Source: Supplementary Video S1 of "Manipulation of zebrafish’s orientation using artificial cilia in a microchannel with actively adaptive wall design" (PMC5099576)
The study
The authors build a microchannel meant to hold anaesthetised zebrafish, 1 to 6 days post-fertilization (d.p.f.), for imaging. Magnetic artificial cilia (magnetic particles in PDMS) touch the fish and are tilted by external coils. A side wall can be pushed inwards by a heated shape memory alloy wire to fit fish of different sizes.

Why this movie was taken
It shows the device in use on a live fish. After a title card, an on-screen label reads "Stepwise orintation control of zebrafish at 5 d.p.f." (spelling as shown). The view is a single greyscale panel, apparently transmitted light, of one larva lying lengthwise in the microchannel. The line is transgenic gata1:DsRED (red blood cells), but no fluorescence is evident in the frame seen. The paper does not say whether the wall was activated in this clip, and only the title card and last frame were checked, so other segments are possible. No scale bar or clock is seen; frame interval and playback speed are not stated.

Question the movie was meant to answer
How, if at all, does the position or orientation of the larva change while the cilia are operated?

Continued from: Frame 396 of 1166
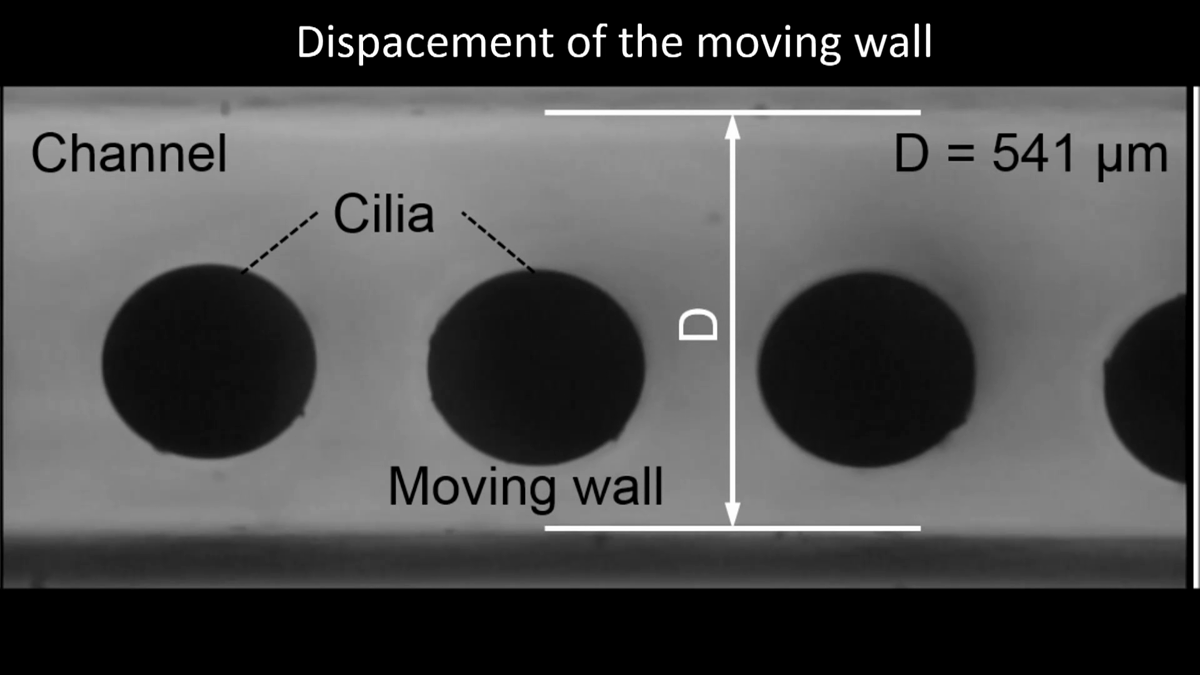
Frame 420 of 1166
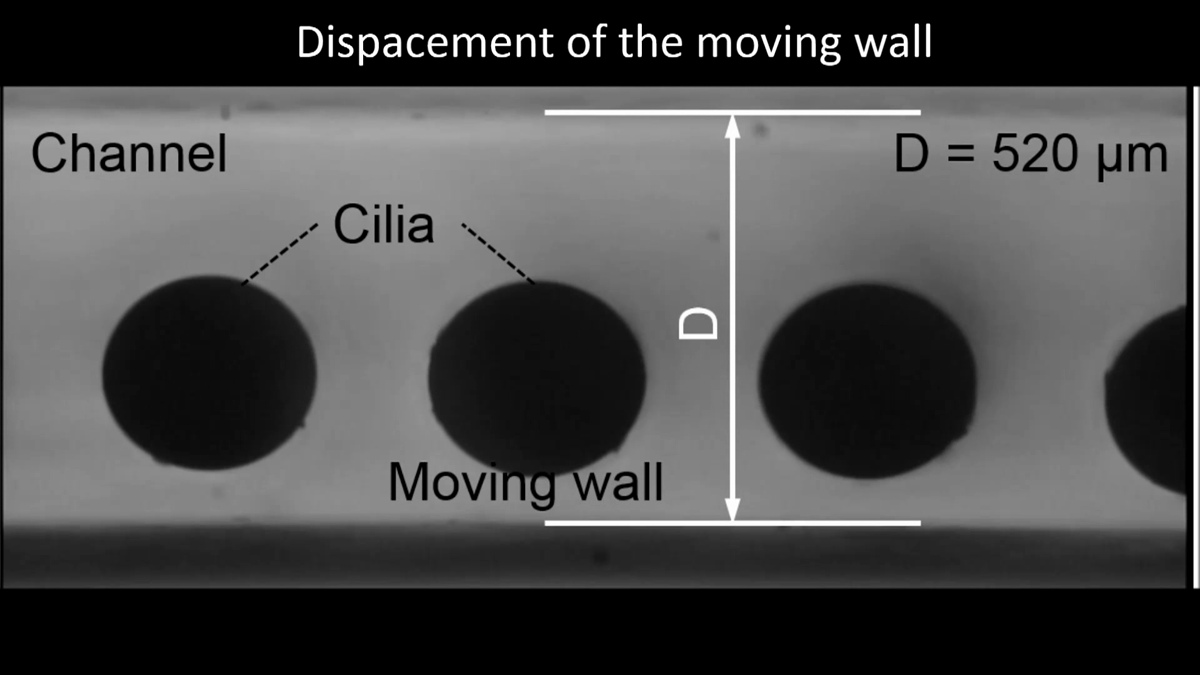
The larva is still absent, so this shows only the confinement available to it: the wall closes again, from a labelled 541 to 520 µm, for a total of 80 µm, about 13%. The cilia stay round and upright but now sit roughly 75 µm off the midline. Specks in the channel move the same way, so the cilia are not being tilted. Because this motion is toward the advancing wall, I should correct my preference for simple floor compression, which would push them away; floor slip, stretching or image realignment are all possible.

For a fish, the gap may now be narrower than some 5 d.p.f. heads across the eyes, so the head would probably touch both walls. The cilia have only about 60 to 70 µm of clearance on the moving-wall side but about 210 µm on the other, so a sideways stroke, and the roll it drives, might be shorter in one direction.

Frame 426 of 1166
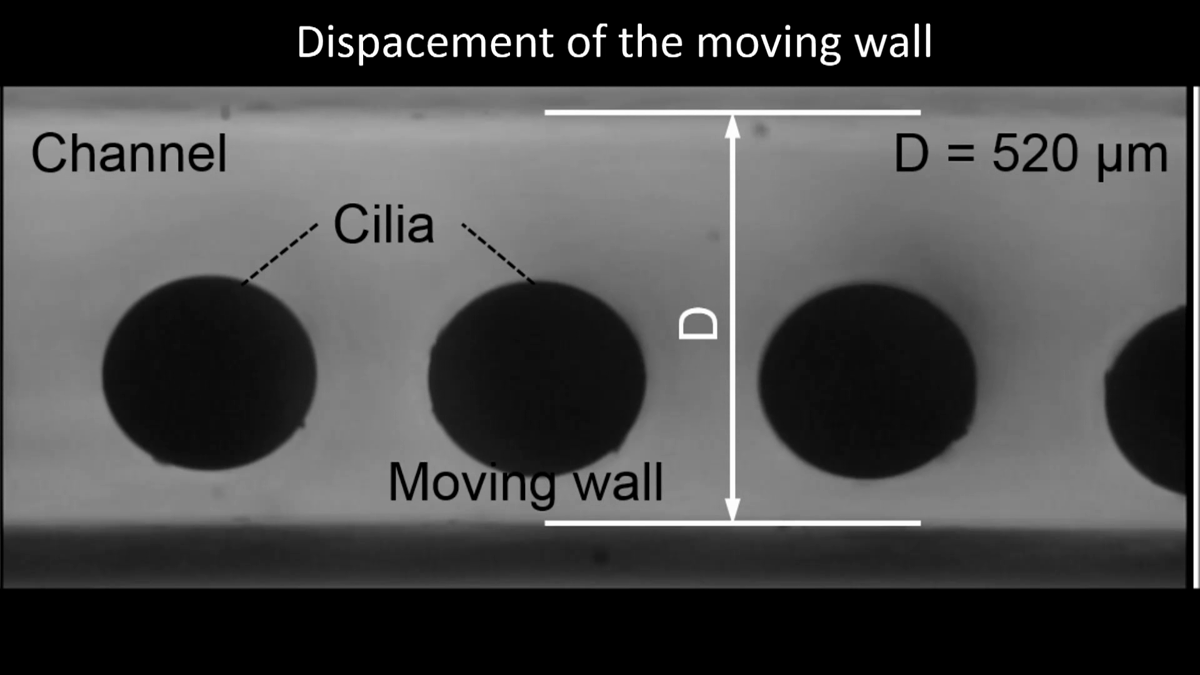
The larva is still absent and the empty channel does not change: the gap stays at the labelled 520 µm, and the cilia remain upright, round and off-centre toward the moving wall. This tells us that the narrowest fit so far is at least displayed as a steady state, but a still image would look the same, so it is not evidence that the wall could hold against a living body.

That difference would matter for a fish. Even under anaesthesia the heart normally keeps beating, and the soft head and yolk region yield slowly under load, so a wall that crept or relaxed would change the contact force and perhaps let the body roll between cilia strokes. Whether the posture of a 5 d.p.f. larva stays fixed at such a gap can only be judged once one is in the channel.

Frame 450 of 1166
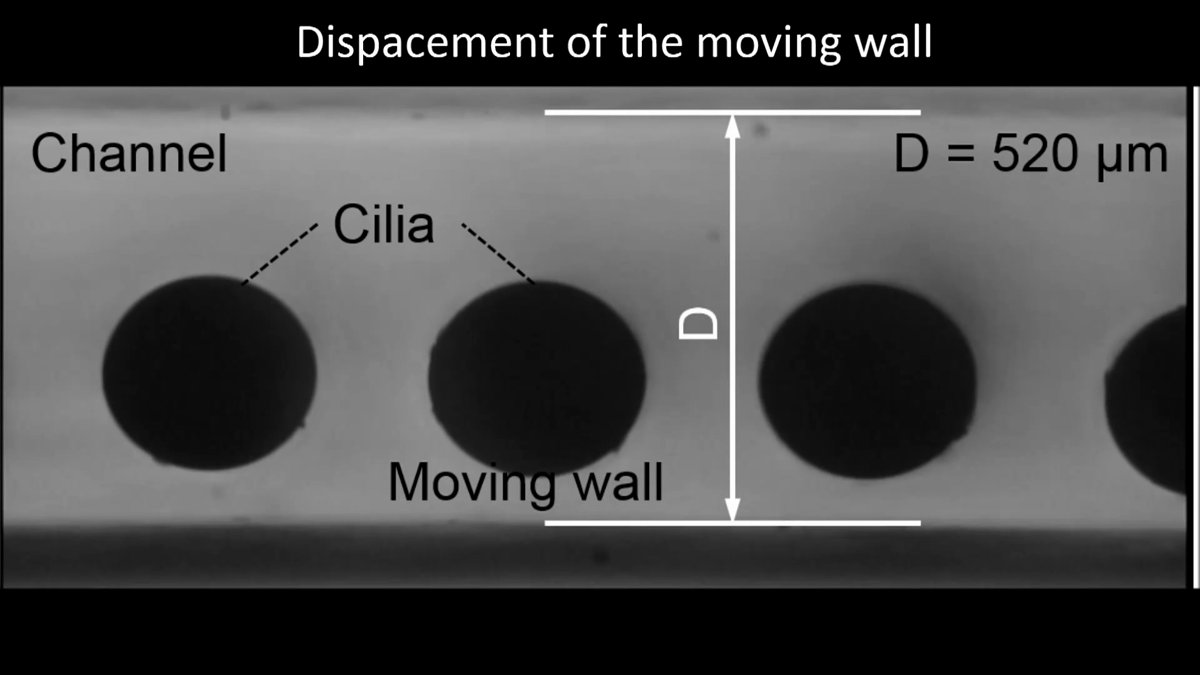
The larva is still absent and the empty channel does not change. The gap stays at the labelled 520 µm, and the cilia and the specks around them keep their positions, so there is still no test of whether a body stays put at this fit. A longer hold adds little, because a repeated still would look identical.

One earlier reading needs adjusting: the cilia are not quite round, but about 10% longer along the channel than across it. They have shown no progressive tilt, so their made shape or a slight stretch of the picture is more likely than actuation. If the picture is stretched and the fish clip shares this, a larva would look longer and slimmer than it is. Roll would then be better judged from how the eyes and swim bladder overlap than from body proportions.

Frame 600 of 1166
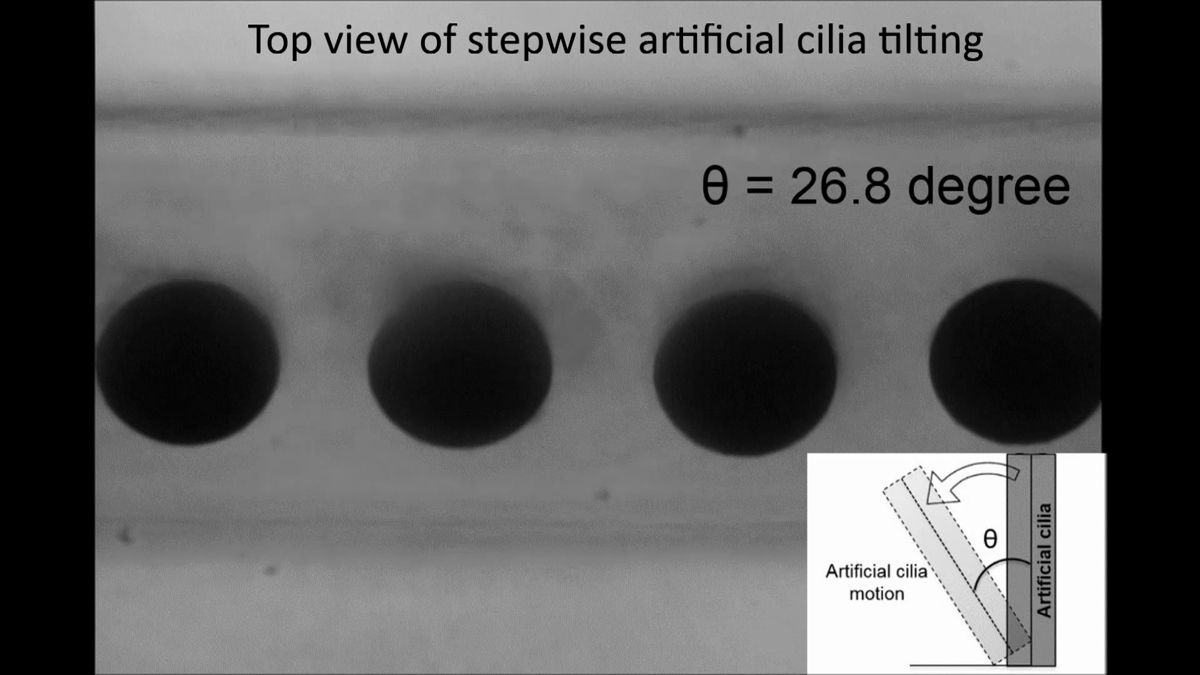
The larva is still absent, but the cilia now show the stroke that would act on it: they tilt together sideways across the channel, toward one wall. From a labelled starting point the angle rises through 1.5, 5.7, 10.5, 15.7 and 21.1 to 26.8 degrees. Each position appears at once and is then held for about the same time, so these are stills and the real speed of the stroke is unknown. Wall edges and specks stay put while blurred flanks emerge behind the moving tips, so this is real bending or tilting rather than image drift. It supports my expectation of a rolling drag across the body's long axis. The cilia start near the midline, so the offset seen as the wall closed is not a fixed feature.

Taking tips as about 250 µm wide, they travel roughly 65 µm. If a 250 µm-wide trunk rolled without slipping, that would turn it about 30 degrees, but the broader head less, perhaps twisting the body between them. Slip over mucus-coated skin would reduce both, and tilting also lowers the tips, probably easing their contact pressure.

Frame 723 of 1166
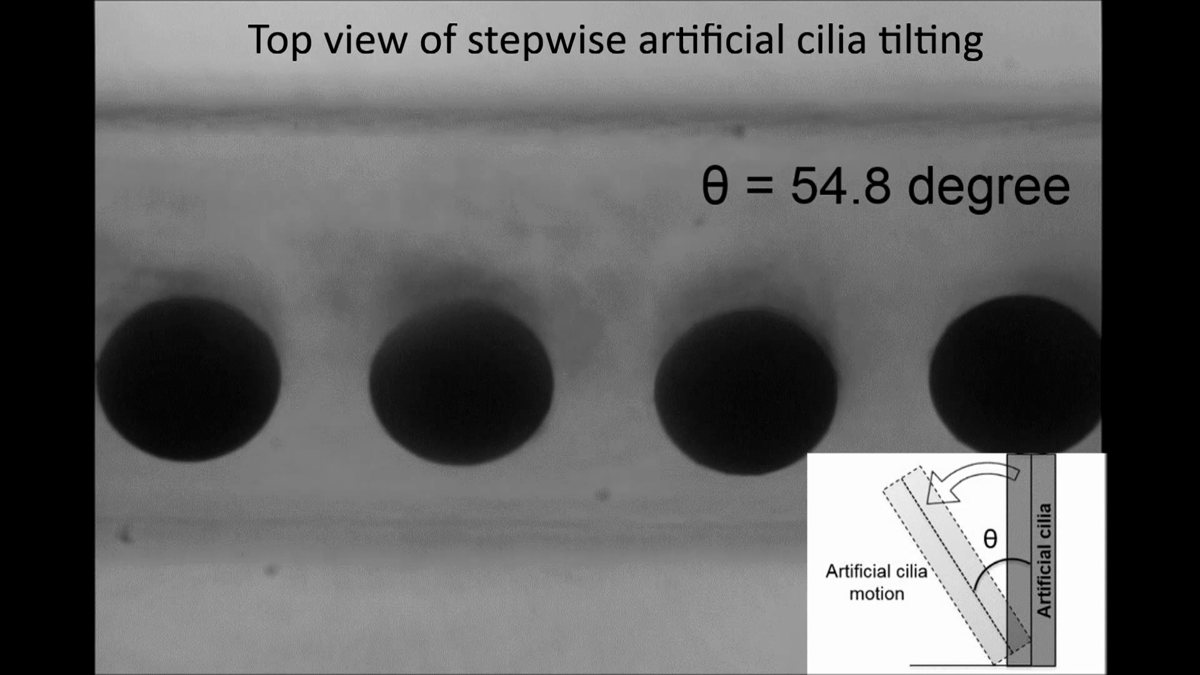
The larva is still absent, but the drive that would roll it carries on in the same direction. The labelled angle rises from 26.8 through 32.6, 38.7 and 45.5 to 54.8 degrees, again as held stills, so neither the speed of the stroke nor any recoil between positions can be judged. All four cilia shift sideways almost equally while the walls stay put, so a body lying along them should be dragged evenly, with any head-to-trunk twist coming mainly from its own shape.

The tips gain only about 20 to 25 µm, less than in the earlier stretch, and the later steps add least. No-slip rolling of a 250 µm-wide trunk would thus add only about 10 degrees, making roughly 40 in all. The tips also keep nearly round outlines, although a rigid 55-degree tilt should visibly foreshorten them. The label may therefore not be the tip's true tilt, which weakens my earlier idea of tips dropping and easing pressure on the skin. Larger turns would probably need repeated strokes or a better lever on the body.

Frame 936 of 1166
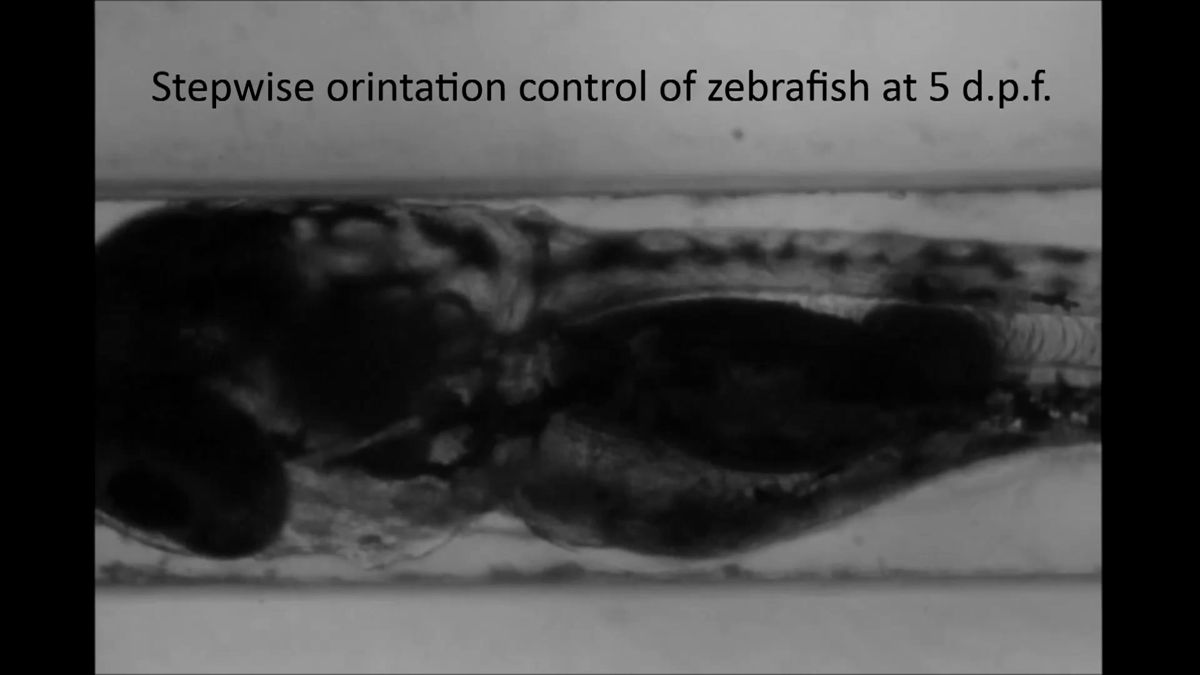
The larva is finally in view, lying broadly on its side: its pigmented back faces one wall, its belly bulges toward the other, and the notochord shows behind the trunk organs as a band of stacked cells. A paired still labelled without and with the moving wall appears first. The gap is only about 3% narrower with the wall, roughly 15 to 20 µm, yet the posture differs: without it the front of the head slopes farther from the dorsal wall and more of the ear region is clear of shadow. Two stills cannot say whether the wall, the cilia or handling made that difference. The orientation-control view opens on the "with" state itself, so it gives a baseline rather than evidence of roll.

Dark rounded areas under the ear region and behind the swim bladder lie about two cilium spacings apart, so they are probably cilia seen through the body, while the darkness between them is partly swim bladder. This supports contact at several points from head to trunk.

The abdomen is about 480 µm deep here, taking cilia as 250 µm wide, so my 250 µm trunk overestimated roll: no-slip drag of about 90 µm would give nearer 20 degrees. Heartbeat and anaesthetic depth cannot be judged.

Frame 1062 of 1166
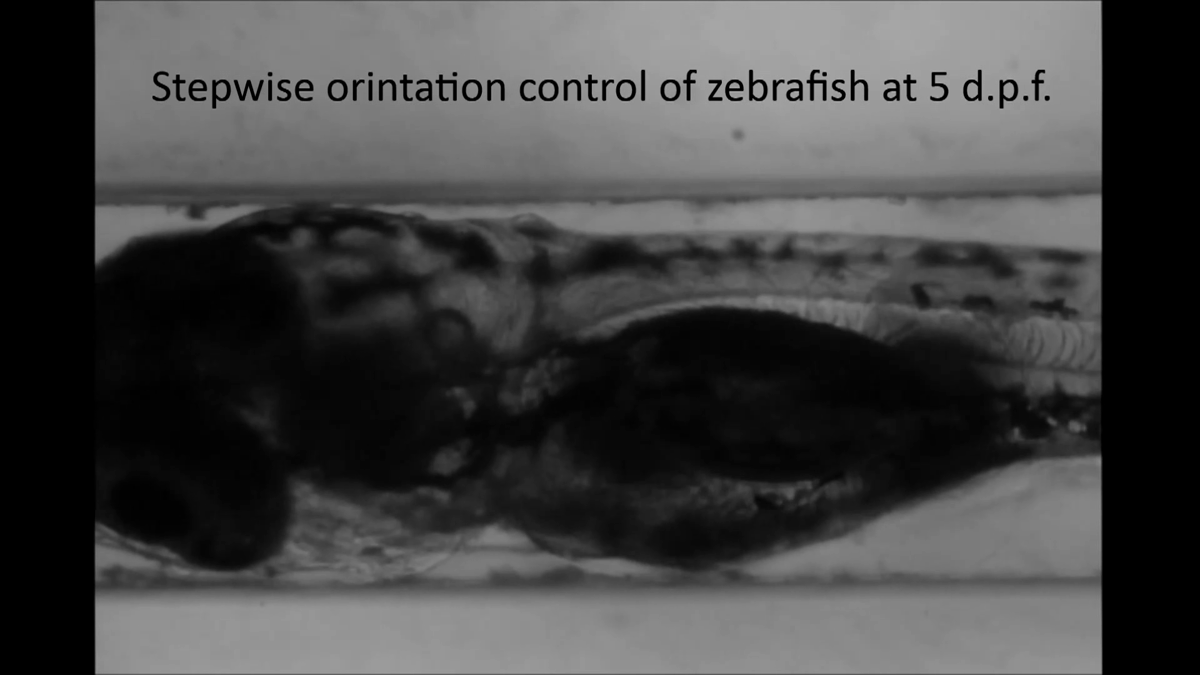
The cilia are now stroking toward the larva's belly, and the body follows only partly. The rounded shadow behind the swim bladder moves roughly 50 µm bellyward, uncovering notochord and sharp pigment cells, and a similar shadow clears part of the ear region. This supports my reading of these shadows as cilia beneath the body, but newly visible structures are not in themselves evidence of roll.

The head gives better evidence. A ring in the ear region, probably part of the inner ear, shifts about 19 µm bellyward relative to the walls, while the pigmented dorsal margin above it shifts only about 5 µm. Tissue moving inside a nearly fixed outline fits roll better than sliding. Farther forward the dorsal margin leaves the wall by roughly 20 to 30 µm, about twice the lower eye's shift. If the upper dark mass is partly the second eye, this suggests a small roll toward true side view. The eyes lay apart at the start, so my "broadly on its side" baseline fits the trunk better than the obliquely held head.

The trunk barely shifts, so much of the stroke is probably lost there to skin slip and soft-tissue shear. The posture changes in five abrupt jumps between held images, so this is a series of stills: it shows successive positions, but not the speed of turning or whether a tail flick fell between them.

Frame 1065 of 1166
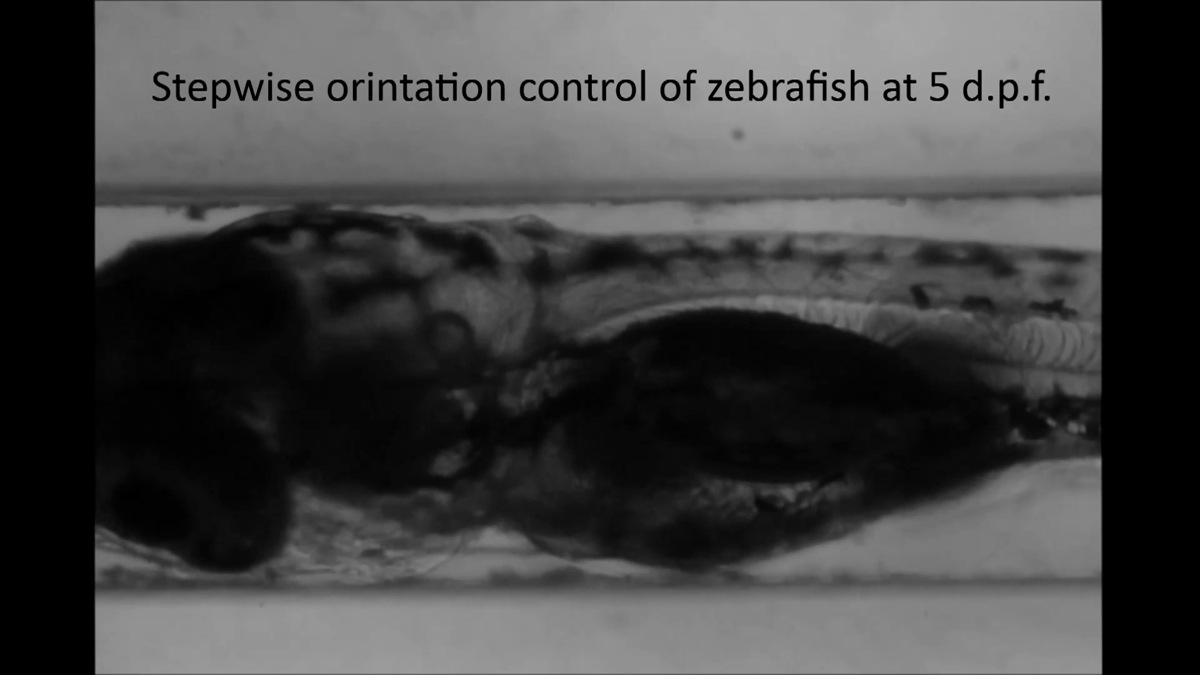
The larva is carried one more small step bellyward, and again the head moves while the trunk lags. Relative to the walls, the front of the head's dorsal margin moves about 5 µm farther from the wall and the ear ring about 3 µm bellyward, and a little more of the ear region emerges from the shadow of the underlying cilium. The cilium behind the swim bladder advances roughly 10 µm. In the trunk, the pigment cells, the notochord and the edge of the swim bladder keep nearly the same relation to one another, so any new roll is confined to the head and is very small.

The head shift with a quiet trunk fits the earlier picture of slip and soft-tissue shear absorbing most of the drag. The body continues in the same direction as before, with no return toward its starting posture. The step appears at once between two stills, so it says nothing about the speed of the motion, muscle activity or heartbeat.

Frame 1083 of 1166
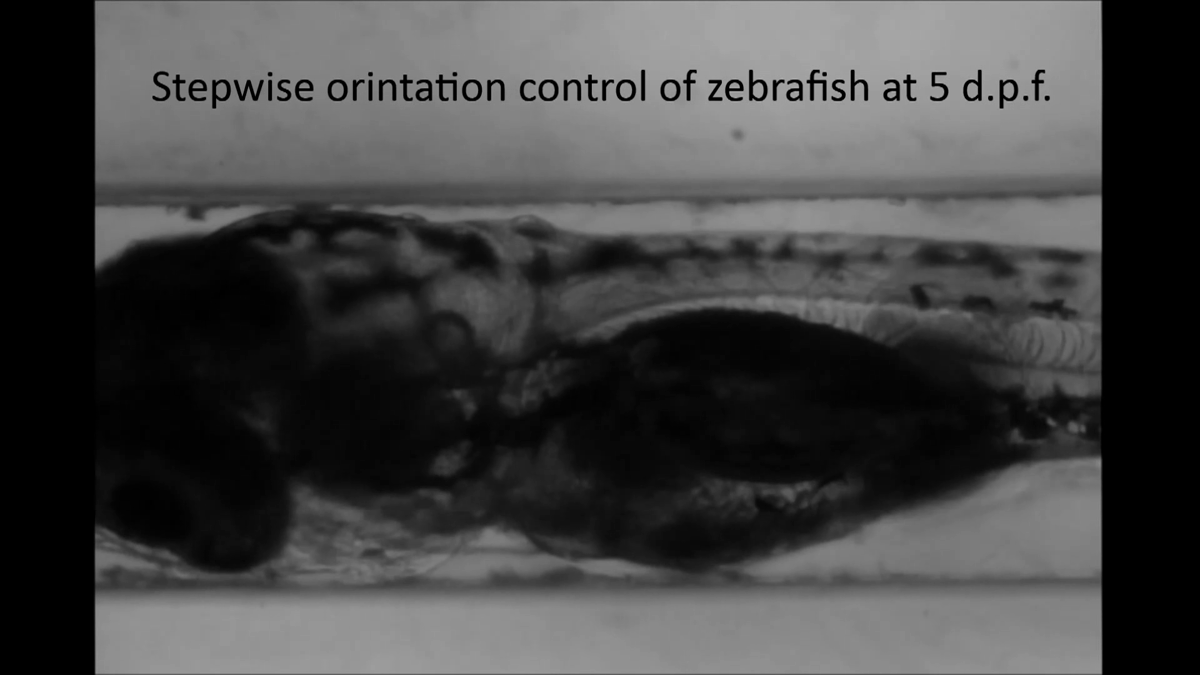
The larva shows no change at all: the lower eye, the head's dorsal margin, the ear region, the notochord, the pigment cells and the cilium shadow all keep their places. This is a single still repeated, so the stillness is not evidence that friction holds the body between steps. Whether the larva would keep this posture against tilted cilia, or without them, remains untested.

The soft tissue behind the lower eye and below the ear, where the heart should lie, is just as still for the same reason. At 5 d.p.f. a zebrafish heart typically beats two to three times a second, and a standard tricaine dose changes the rate only marginally in larvae [PMC8996001], so a live recording should normally show some pulsing if the heart were in clear view. Its absence here therefore says nothing about circulation, anaesthetic depth or compression by the wall.

